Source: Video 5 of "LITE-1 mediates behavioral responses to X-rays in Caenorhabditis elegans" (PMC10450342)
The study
The authors expose single C. elegans worms to pulses of X-rays, film their behaviour, and test whether the worm's UV-photoreceptor protein LITE-1 plays any part in what they do.

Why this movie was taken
It belongs to the swimming assay. One adult hermaphrodite of the transgenic strain pmyo-3::lite-1, which expresses LITE-1 in muscle cells, swims in a 5 µL drop of M9 buffer on a glass slide without a coverslip. The worm is filmed before, during and after unfocused X-rays at 0.74 Gy/s that cover the whole field fairly evenly, so it cannot leave the irradiated zone. Single view, white-light illumination, no fluorescent marker shown. By the protocol, each trial is 20 s baseline, 20 s X-rays and 20 s afterwards; no clock, X-ray indicator or scale bar is visible in the first and last frames, and playback speed is not stated. Identified from the file number and the drop; a wild-type control movie (Video 6) was filmed the same way.

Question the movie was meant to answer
Does the swimming of a worm with LITE-1 in its muscles change during or after X-ray exposure, and if so how and when?

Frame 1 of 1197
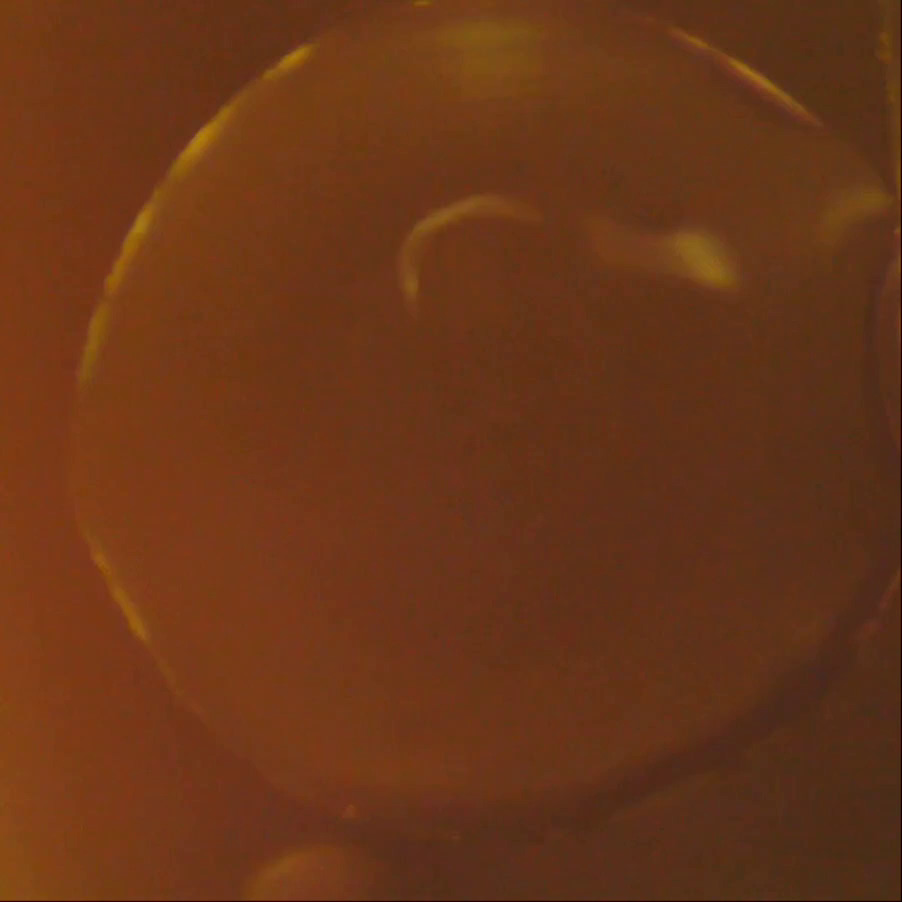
A single adult worm is suspended in a drop of buffer, its body bent into one smooth C, with most of its length curving to the same side. That is the posture expected of swimming: in other work, worms in liquid thrash by alternating C-shaped bends, roughly one to two cycles per second. Each bend arises when cholinergic motor neurons excite the body-wall muscle on one side, dorsal or ventral, while GABAergic neurons relax the opposite side; stretch feedback and the worm's elastic, pressurised body help carry the wave along and reverse it.

In this strain the myo-3 promoter places LITE-1 in those body-wall muscles, which normally lack it. UV or blue light is known to make such muscles contract, probably through calcium entry. If X-rays also engage LITE-1, directly or through radiation-made peroxide or other reactive products, muscles on both sides could contract together, and the alternating bends should shrink or stop. Paralysis would thus be the readout, bypassing sensory neurons.

By the protocol this is baseline, before X-rays. The bend shows curvature without obvious kinking, but one still cannot separate an active stroke from a held posture, and head and tail are not distinguishable. The blurred bright patch beside the worm is probably a reflection, not a second animal.

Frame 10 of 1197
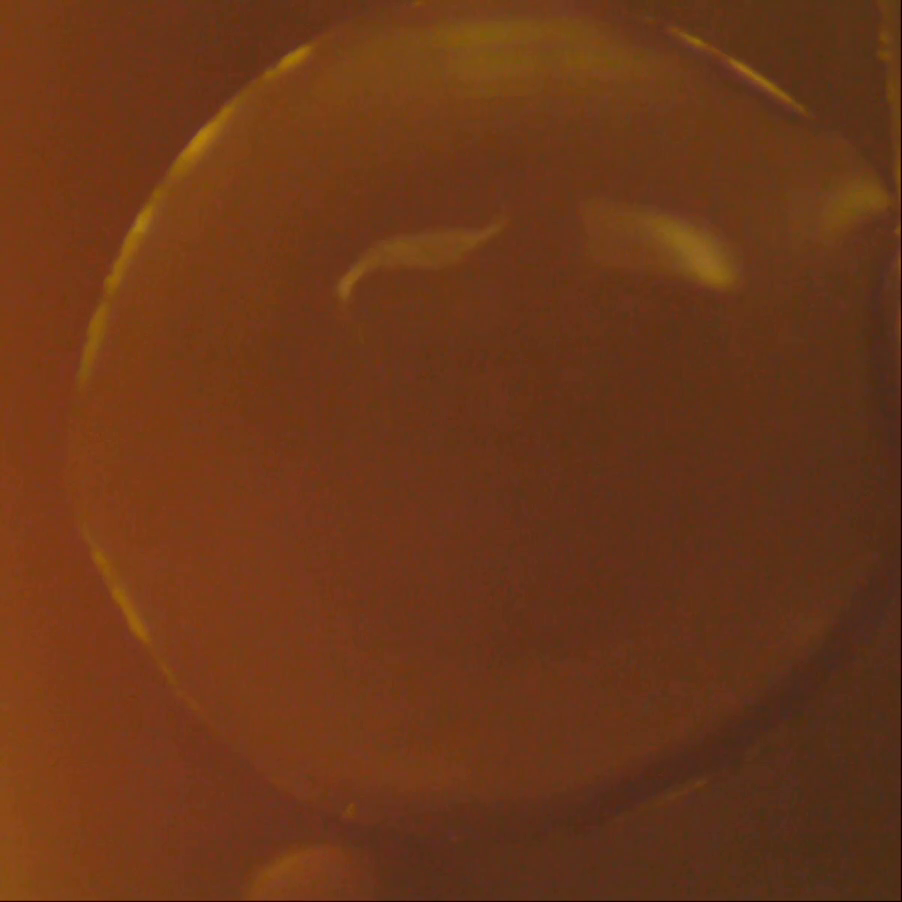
The worm is actively swimming: its dorsal and ventral body-wall muscles take turns shortening, so the earlier bend was part of a stroke and not a held posture. The C flips to the opposite side and back again, then gives way to S shapes whose two ends curve in opposite directions. An S fits a bend travelling along the body, with muscle at one end already in the next phase, probably through the stretch feedback described before.

One end has a pale, translucent tip in front of a compact bright patch. That is what a head would show, where the clear pharynx meets the granule-filled intestine, but the wave's direction is not yet clear enough to confirm it.

LITE-1-bearing muscle can therefore contract and relax on alternate sides under the white light, with no sign of tonic contraction in this presumed baseline. The bend goes to the other side and back in about four frames. Without a clock this gives no rate, but a film at about ten frames per second would make it a vigorous thrash. The broader midbody probably reflects motion blur or body roll rather than swelling.

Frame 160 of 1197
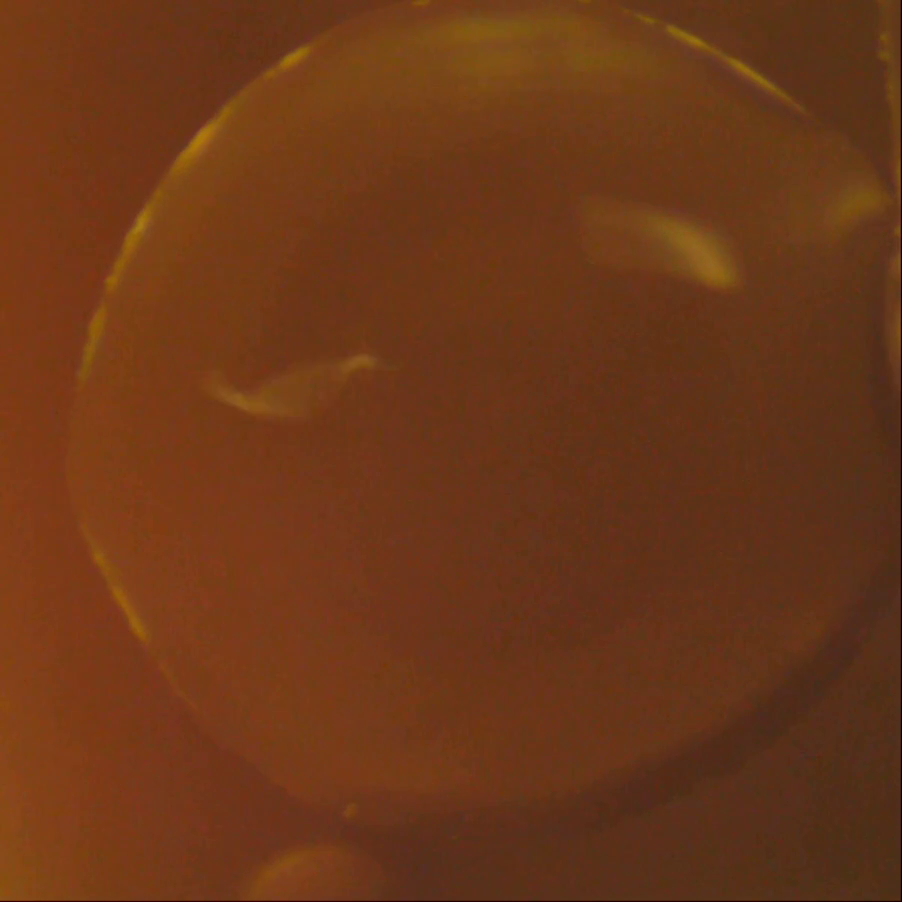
The worm turns its alternating bends into travel: it swims to the margin of the drop, stays there for some tens of frames while still bending, then turns and swims back inward. C and S postures with bends to both sides accompany the trip, so dorsal and ventral muscle keep working in turn, and asymmetric or travelling bends probably supply the thrust.

The end with the translucent tip and bright patch leads on the way out and again on the way in. Worms in liquid mostly swim forward, so this is probably the head. At the margin the head end lies against the liquid's edge while the body folds into a deep S; it then curls tightly inward, and the body swings round to point into the drop. This looks like an omega-like turn, and so a reorientation and not a simple reversal, although surface tension may have redirected the worm. Touch neurons acting through the backward command interneurons could have started it.

The slim body in that S, followed by another broad, smeared midbody, supports blur over swelling. Before any X-ray label, LITE-1-bearing muscle bends deeply and relaxes even at the rim, with no sign of paralysis.

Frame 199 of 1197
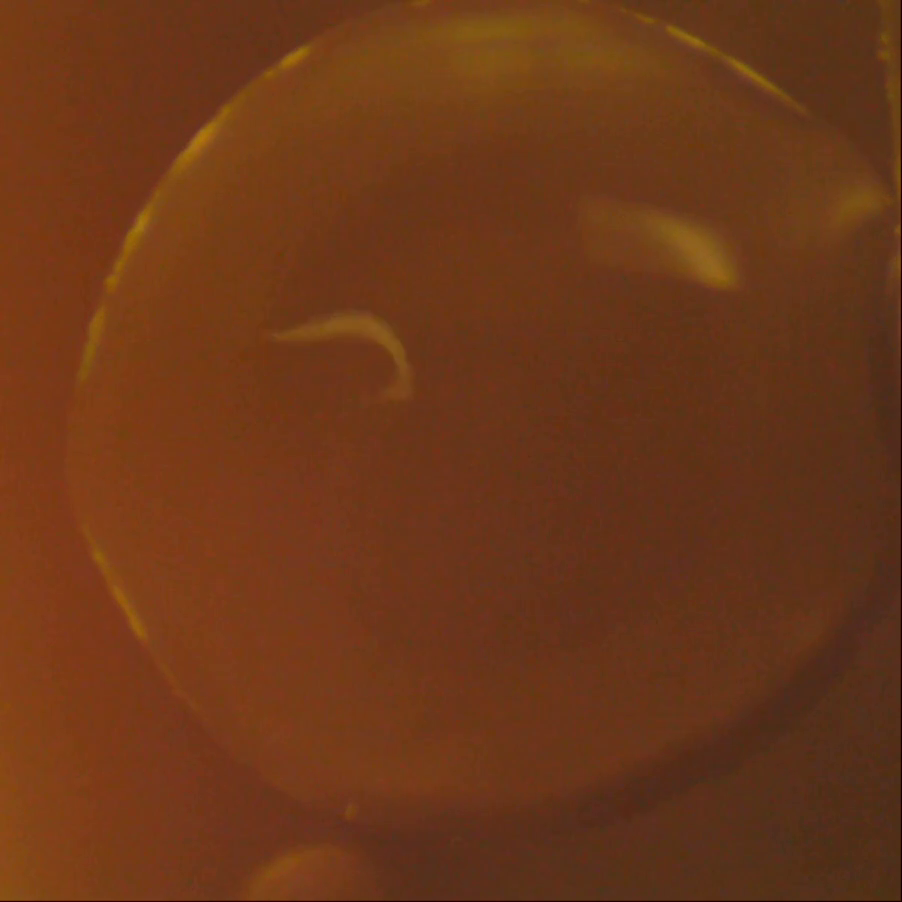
The worm breaks its run of ordinary strokes with one very deep bend, probably an omega-like turn. It first alternates C and S postures, with the presumed head leading, then curls into a nearly closed ring. It releases this within a few frames, swings through a shallow bend toward the other side, and bends back into a hook on the same side as the ring. Muscle along almost the whole of one side therefore shortened while the other lengthened, and then let go. In other work, omega turns are usually ventral and driven by head motor neurons such as SMD and RIV; which side this is cannot be seen, and an exaggerated swimming stroke would look similar.

The coil is not the tonic contraction expected from LITE-1: activating muscle on both sides should stiffen or shorten the body, not roll it up, and this bend promptly relaxes. The end that curls inside the ring carries the translucent tip; the finely tapered end outside it is probably the tail. No X-ray label has appeared, so isolated coils later would not by themselves indicate an X-ray effect.

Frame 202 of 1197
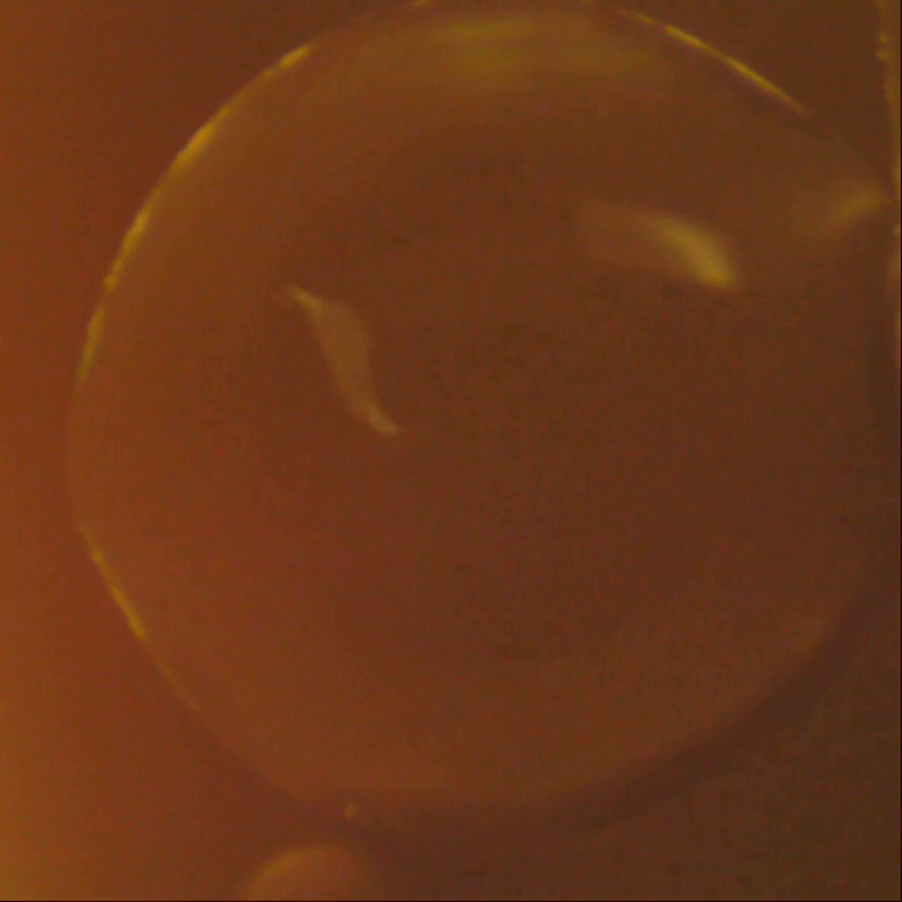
The worm releases its deep bend and swings into the next stroke: the muscle that had shortened on the inside of the hook lets go, and the opposite side probably takes over. The hooked end opens out and the body passes through a nearly straight, shallow S, with the midbody spread broadly between two narrower ends. That pattern fits a midbody sweeping from one side to the other during the exposure.

The worm's outline is shorter end to end than the hook was along its curve, which could suggest muscle contracting on both sides. But the wide midbody is fainter, as a smear would be, so blur or tilt out of the focal plane is likelier than LITE-1-driven shortening.

The change happens in one step and the blurred posture then seems to stay fixed. A moving body cannot do that, so some images are probably repeated, and a posture unchanged over one step need not be a held one. No X-ray label is on, so this is still baseline.

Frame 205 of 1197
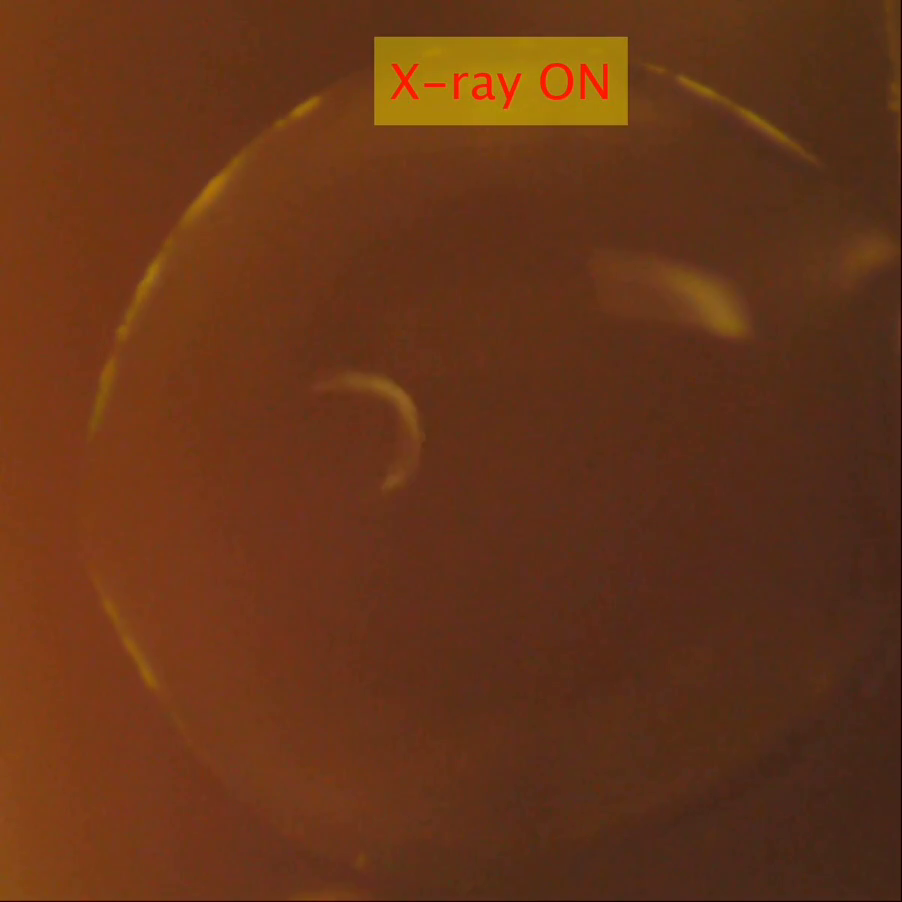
The X-rays are now on, according to the on-screen label, and the worm's first recorded postures under irradiation are still those of swimming. It passes from a shallow S into a deep, smooth C, so muscle along most of one side has shortened while the other has lengthened. Motor neurons are probably still driving the two sides out of phase. Tonic LITE-1-driven contraction on both sides should instead oppose this bend.

An early lack of effect does not exclude LITE-1 involvement: at 0.74 Gy/s, little dose may have accumulated, and if LITE-1 is reached through reactive products, or calcium has to build up in the muscle, a response could need time.

The whole drop shifts and dims as the label appears, and it does the same in the wild-type film, so this is a change in the set-up and not something the worm does. It makes the exact moment of onset uncertain by a frame or two.

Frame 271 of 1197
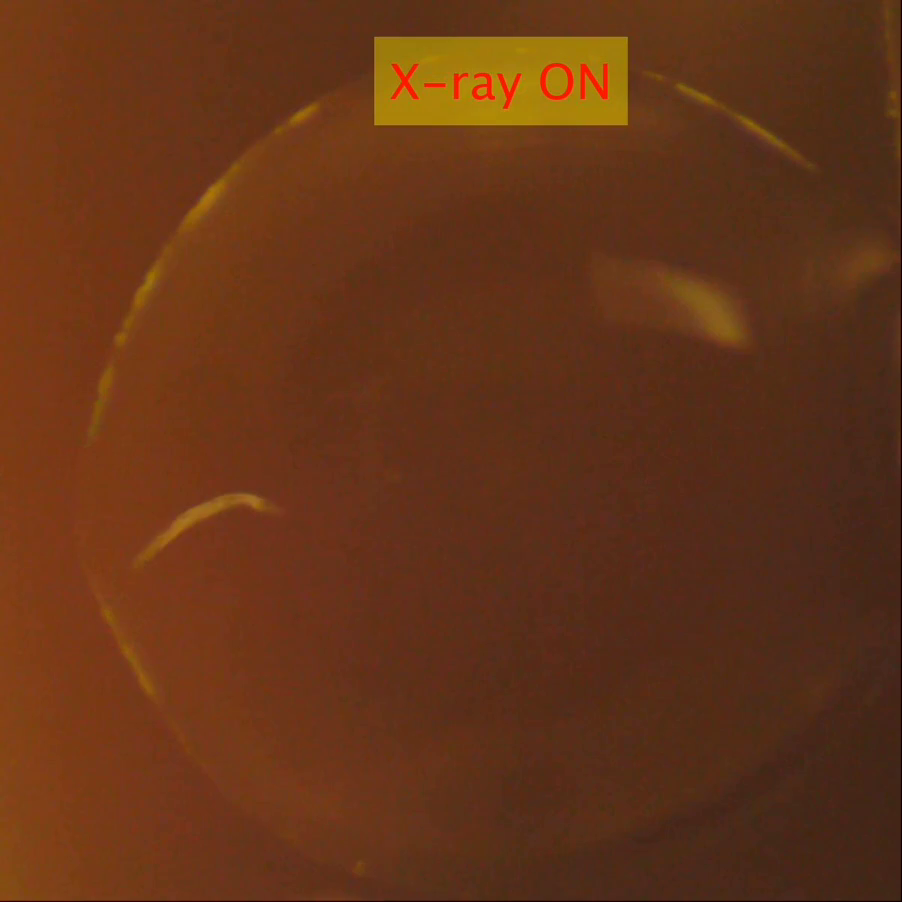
The worm starts this interval swimming normally under X-rays and ends it slowed: its muscle no longer lets go between strokes as it did. For about 40 frames it thrashes and travels head first, with bends reversing between successive samples as in baseline. Then the strokes lengthen. Smooth arcs replace the smeared midbody, and the body holds one shallow arc almost unchanged for several samples before the head end swings round to a new, equally stiff curve. Frame-to-frame change in the body's outline falls from about 0.7 to about 0.4.

This happens while the whole worm is still clear of the rim, so surface tension cannot be the cause. A shallow, slowly changing curve is what added tone in dorsal and ventral muscle together would give: motor neurons may still alternate, but each side pulls against one that does not fully relax. That fits X-rays beginning to engage LITE-1 in the muscle, with a delay of about 40 frames that could reflect dose or calcium building up. A spontaneous pause remains possible from this interval alone.

The worm is at most slightly shorter than in baseline, and it can still turn, so this is slowing and stiffening, not yet paralysis.

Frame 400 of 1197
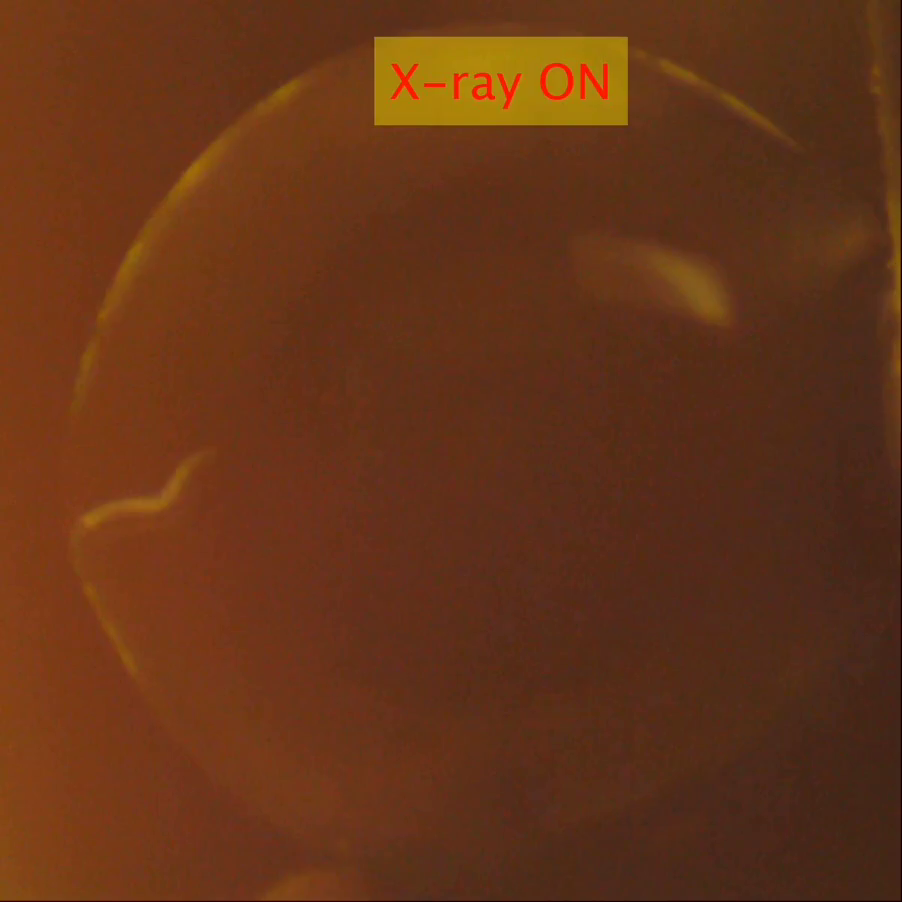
The worm becomes almost completely paralysed under the X-rays: its body-wall muscle contracts on both sides and stays contracted. First, still free in the drop, it holds a bent, angular posture for several samples, jerks to another, holds that, and drifts head first to the margin without thrashing. From about frame 311 to 385 the body lies nearly motionless as a short, stiff, slightly kinked rod; only small changes of curve and a slow curl of the tail tip remain. Motion falls to about an eighth of baseline.

The body also shortens. Measured from the bright patch behind the head to the tail tip, which leaves out the part that could hide at the rim, it loses roughly a quarter to a third of its baseline length. Shallow crawling-like bends from load at the rim would not shorten it, and the arrest began before it touched the edge; in baseline this worm bent deeply at the same rim. Simultaneous dorsal and ventral contraction explains both changes. Elsewhere, activating LITE-1 in this tissue with a chemical stops swimming and shortens worms by about 15% (PMC13419714).

Near the end of the interval the tail uncurls, the body lengthens and it shifts a little, with the label still on. Tone seems to ease partly before the beam stops, perhaps because LITE-1 or the muscle desensitises.

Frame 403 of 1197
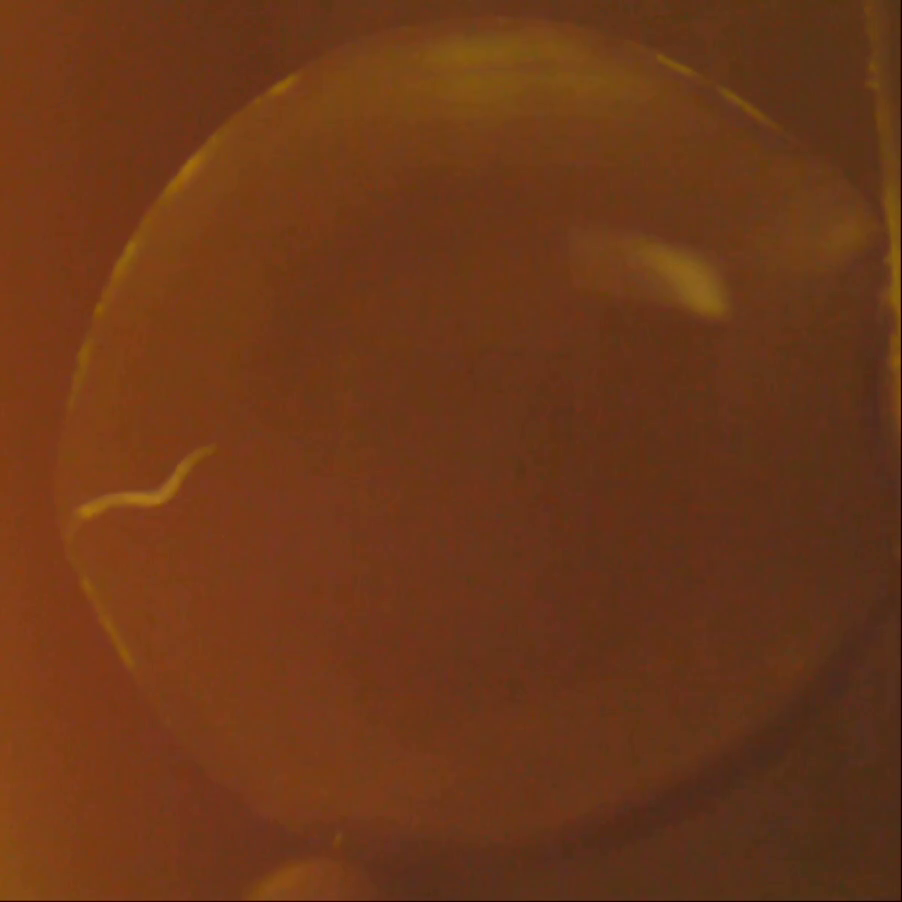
The X-rays are now off, as the on-screen label has gone, and the worm lies in almost the same posture: a shallow double bend, with the head end still against the drop's margin. Its muscle shows no abrupt release as the beam stops. If X-rays act through LITE-1, the contraction outlasts the stimulus, as it would if calcium in the muscle or an activating product took time to clear.

The body is longer than when it was most rigid, but from the bright patch behind the head to the tail it is still nearly a fifth shorter than in baseline, so much of the added tone is still there. The sharper, brighter image comes with the drop's shift and brightening, which also occur in the wild-type film, and is not itself a sign of relaxation.

The label lasted about 200 frames, as did the baseline. If each was 20 s, the movie has roughly 10 frames per second, and about 80 s of recovery may follow. The first slowing then came about 4 s after onset and near-complete stillness lasted about 7 s. How fast deep strokes return will show how quickly the muscle lets go.

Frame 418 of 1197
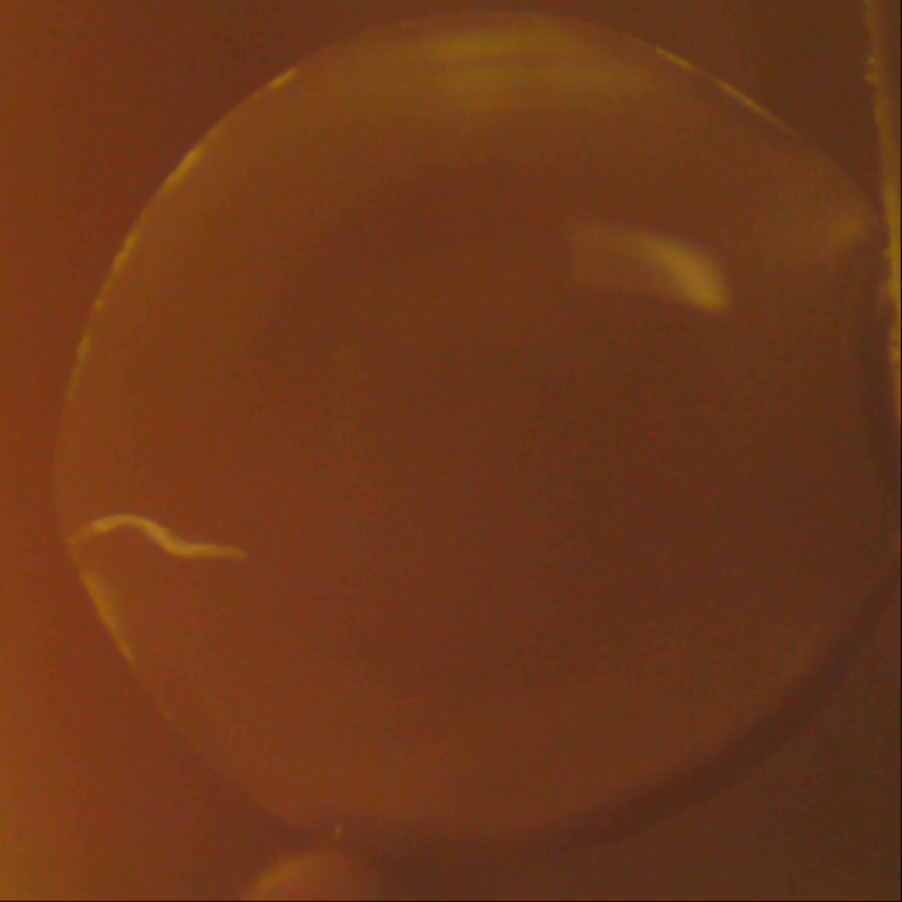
The worm makes one slow sweep after the X-rays, then almost stops, so its muscle can move the body again but the swimming rhythm has not returned. The posterior half swings across, blurring at its tip as it goes, while the translucent head end stays at the drop's margin. The bend nearest the margin deepens, then eases slightly as the tail flattens. Muscle is therefore contracting and letting go locally, no longer fully rigid.

At about 10 frames per second the sweep takes nearly 1 s. In baseline the whole body reversed its bend in about 0.2 s, and a wild-type worm filmed the same way thrashes throughout this period. Residual contraction on both sides probably slows the stroke. Surface tension holding the head adds drag but did not stop this worm bending deeply at the rim in baseline.

The body's length changes little here and stays short of baseline, so the muscle has not fully relaxed.

